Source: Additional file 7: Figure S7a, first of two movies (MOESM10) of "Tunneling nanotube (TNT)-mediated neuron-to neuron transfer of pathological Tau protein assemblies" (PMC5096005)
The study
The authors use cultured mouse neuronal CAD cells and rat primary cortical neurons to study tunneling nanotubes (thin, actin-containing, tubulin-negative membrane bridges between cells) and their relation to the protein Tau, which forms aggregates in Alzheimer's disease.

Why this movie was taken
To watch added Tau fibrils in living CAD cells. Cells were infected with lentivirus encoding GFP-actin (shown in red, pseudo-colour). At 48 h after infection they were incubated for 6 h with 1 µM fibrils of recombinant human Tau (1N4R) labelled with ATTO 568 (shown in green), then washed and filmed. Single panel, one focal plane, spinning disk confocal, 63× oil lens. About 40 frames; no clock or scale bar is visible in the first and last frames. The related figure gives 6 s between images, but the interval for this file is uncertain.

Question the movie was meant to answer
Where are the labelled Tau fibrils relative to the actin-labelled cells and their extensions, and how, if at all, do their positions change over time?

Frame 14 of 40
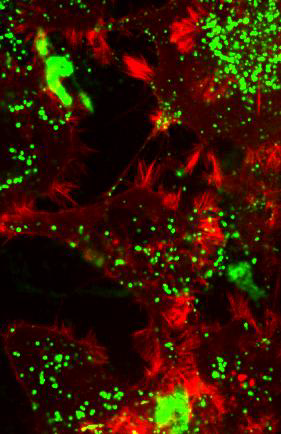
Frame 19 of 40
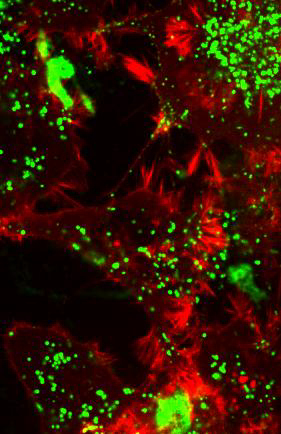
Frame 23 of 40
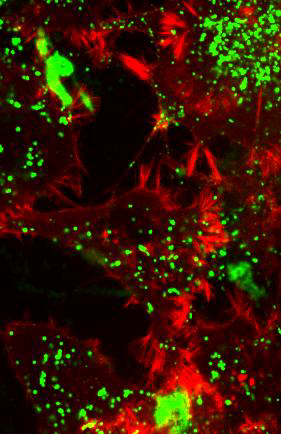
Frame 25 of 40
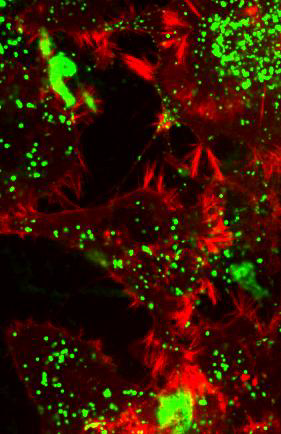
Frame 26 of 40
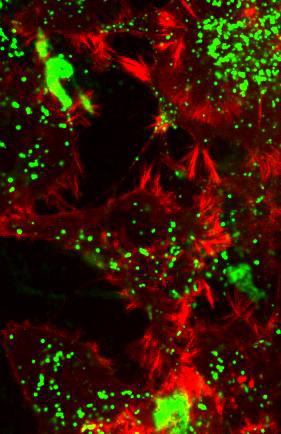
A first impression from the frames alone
Tau specks overtake, pair, part and stall on one bridge, yet all go the same way. Seen: one speck passes another and makes a long jump around frames 14-17. Later specks pair near mid-shaft and separate again, and the follower stalls and then bursts forward near the end. No sustained reverse run was noted. Inference: independent cargoes on a shaft with one effective polarity fit myosin-driven transport, or intermittent coupling to actin flow. Passing also implies room for two cargoes side by side, or one inside and one outside, or more than one fine strand within the apparent bridge.

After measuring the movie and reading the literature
Tau specks move independently along one bridge
On one thin bridge between two cells, specks of labelled Tau moved the same way but at very different speeds, and one raced ahead in a burst, probably passing a slower one.

Fluorescent Tau moves along a thin actin bridge from an elongated cell to its upper-right neighbour. Do the specks move as a train or independently? Nothing here tests the driver: tubulin was not labelled, actin flow could not be measured, and no independent movie could repeat the event. All counts come from one bridge.

I followed four specks in the authors' Tau-only copy, which matches this file frame for frame, after removing up to 5 px of stage jitter. All four make net progress the same way. Three of four take at least one step above 20 µm/min, on a scale inferred from the published kymograph. Reversals are short, the largest about 0.9 µm.

At frame 14 two bright specks (A, B) trail a dimmer one (C). At frame 15 B and C form one elongated spot. At frame 16 one spot is 37 px ahead while the other two moved 1-4 px. That burst, near 79 µm/min, hardly depends on which speck it was. Whether B passed C does. The spot left behind has C's brightness for seven frames (996 ± 158; C before, 975 ± 64), favouring a pass. Against it, the leader is dimmer than B was and may include faint speck E, and A later lost about 30% of its brightness without passing anything. I put the pass at about 65%, one of two encounters. In the other, A stalls, catches C, pairs for about four frames and parts; C leaves first while A stalls again. The late burst in the first reader's account is modest.

Unequal simultaneous speeds argue against a single shared conveyor. They do not identify myosin. The burst is too quick to equate with the paper's 2.83 µm/min average, though the specks' net speeds here also exceed the range in Fig. 7a, so scale or averaging may differ. Specks keep within about 0.1 µm of one actin line, which cannot count strands; CAD bridges are usually bundles (PMC6341166).

The source shows more than it says. Fig. 6a pictures the event and Fig. S7c contains its forks and fast spot, without comment in the passages read. The track drawn in MOESM12 stays with the slow spot when the leader runs ahead, and the kymograph arrows for "the same object" probably mark different specks.

Non-uniform, one-way cargo motion in these bridges is already known. What is left as new is one Tau burst and one probable overtake, at 6 s sampling with saturated spots.

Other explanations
1. No pass: C (perhaps with E's light) jumps ahead and B takes C's place. Leading 1551 is near C plus E (about 1350). B must fall from 1857 to 1126 in two frames and stay low; A's later drop from 1900 to 1300 is a partial precedent. About 20%. Still leaves one burst and unequal speeds.
2. Merging and unequal splitting at frame 15. Cannot be excluded at 5.9 s; the two intensities afterwards roughly fit the old pair. About 10%.
3. E (s 63.2) brightens at frame 16 and no long jump occurs. Needs another speck to vanish in the same frame, and the summed light of the two spots (2677) is close to B plus C (2804). About 5%.
4. A and B swap at frame 14-15 (B steps back 11 px, A jumps). Their brightness cannot separate them. Overlaps the pass reading, since a bright speck still passes C.
5. Uniform actin flow as sole driver. Contradicted by simultaneous unequal speeds; actin flow itself was not measurable.
6. Microtubule transport. The burst speed fits; tubulin was not imaged here, and the paper reports its CAD bridges as tubulin-negative. About 25% for the burst.
7. Riding outside on membrane. Untested.

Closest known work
PMC5096005 (source; passages opened): same recording; mean speed, gallery and kymograph. No overtaking or burst stated.
PMC6341166 (passages opened; nearest outside paper): CAD and SH-SY5Y TNTs are mostly bundles of individual tubes with parallel actin. Mitochondria move one way at 0.05 µm/s, non-uniformly, accelerating in straight segments. Left as new: Tau specks with different simultaneous speeds on one bridge, a roughly 1 µm/s burst and a probable pass (one bridge).
PMC13232226 (preprint, passages opened): bidirectional lysosome transport in microtubule-containing TNTs at speeds consistent with microtubule transport; different cells and cargo.
PMC9336677 (review, passages opened): aggregate spread by TNT; nothing on overtaking in passages read.
PMC8291706 and PMC5833423 (search openings only): alpha-synuclein in lysosomes through TNTs; mitochondria at 17.5 nm/s in nanotubes along microtubules.

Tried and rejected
Stage jitter as the source of long jumps: about 5 px versus 17-38 px steps. A right-hand debris patch as reference: mis-registered, dropped. Counting strands by bridge width: median actin FWHM about 3.8-4.3 px, noisy, not diagnostic. Actin kymograph for flow: moving dots coincide with Tau and may be bleed-through. Neuron movie as a repeat: untestable. Spliced or repeated frames: each frame's best match in MOESM11 and MOESM12 is the same-numbered frame, with no zero-difference frames. My first claim that brightness nearly settles the pass: narrowed, because A lost about 30% without a pass and E may add to the leading spot. Eight searches surfaced no report of Tau specks overtaking on a TNT.

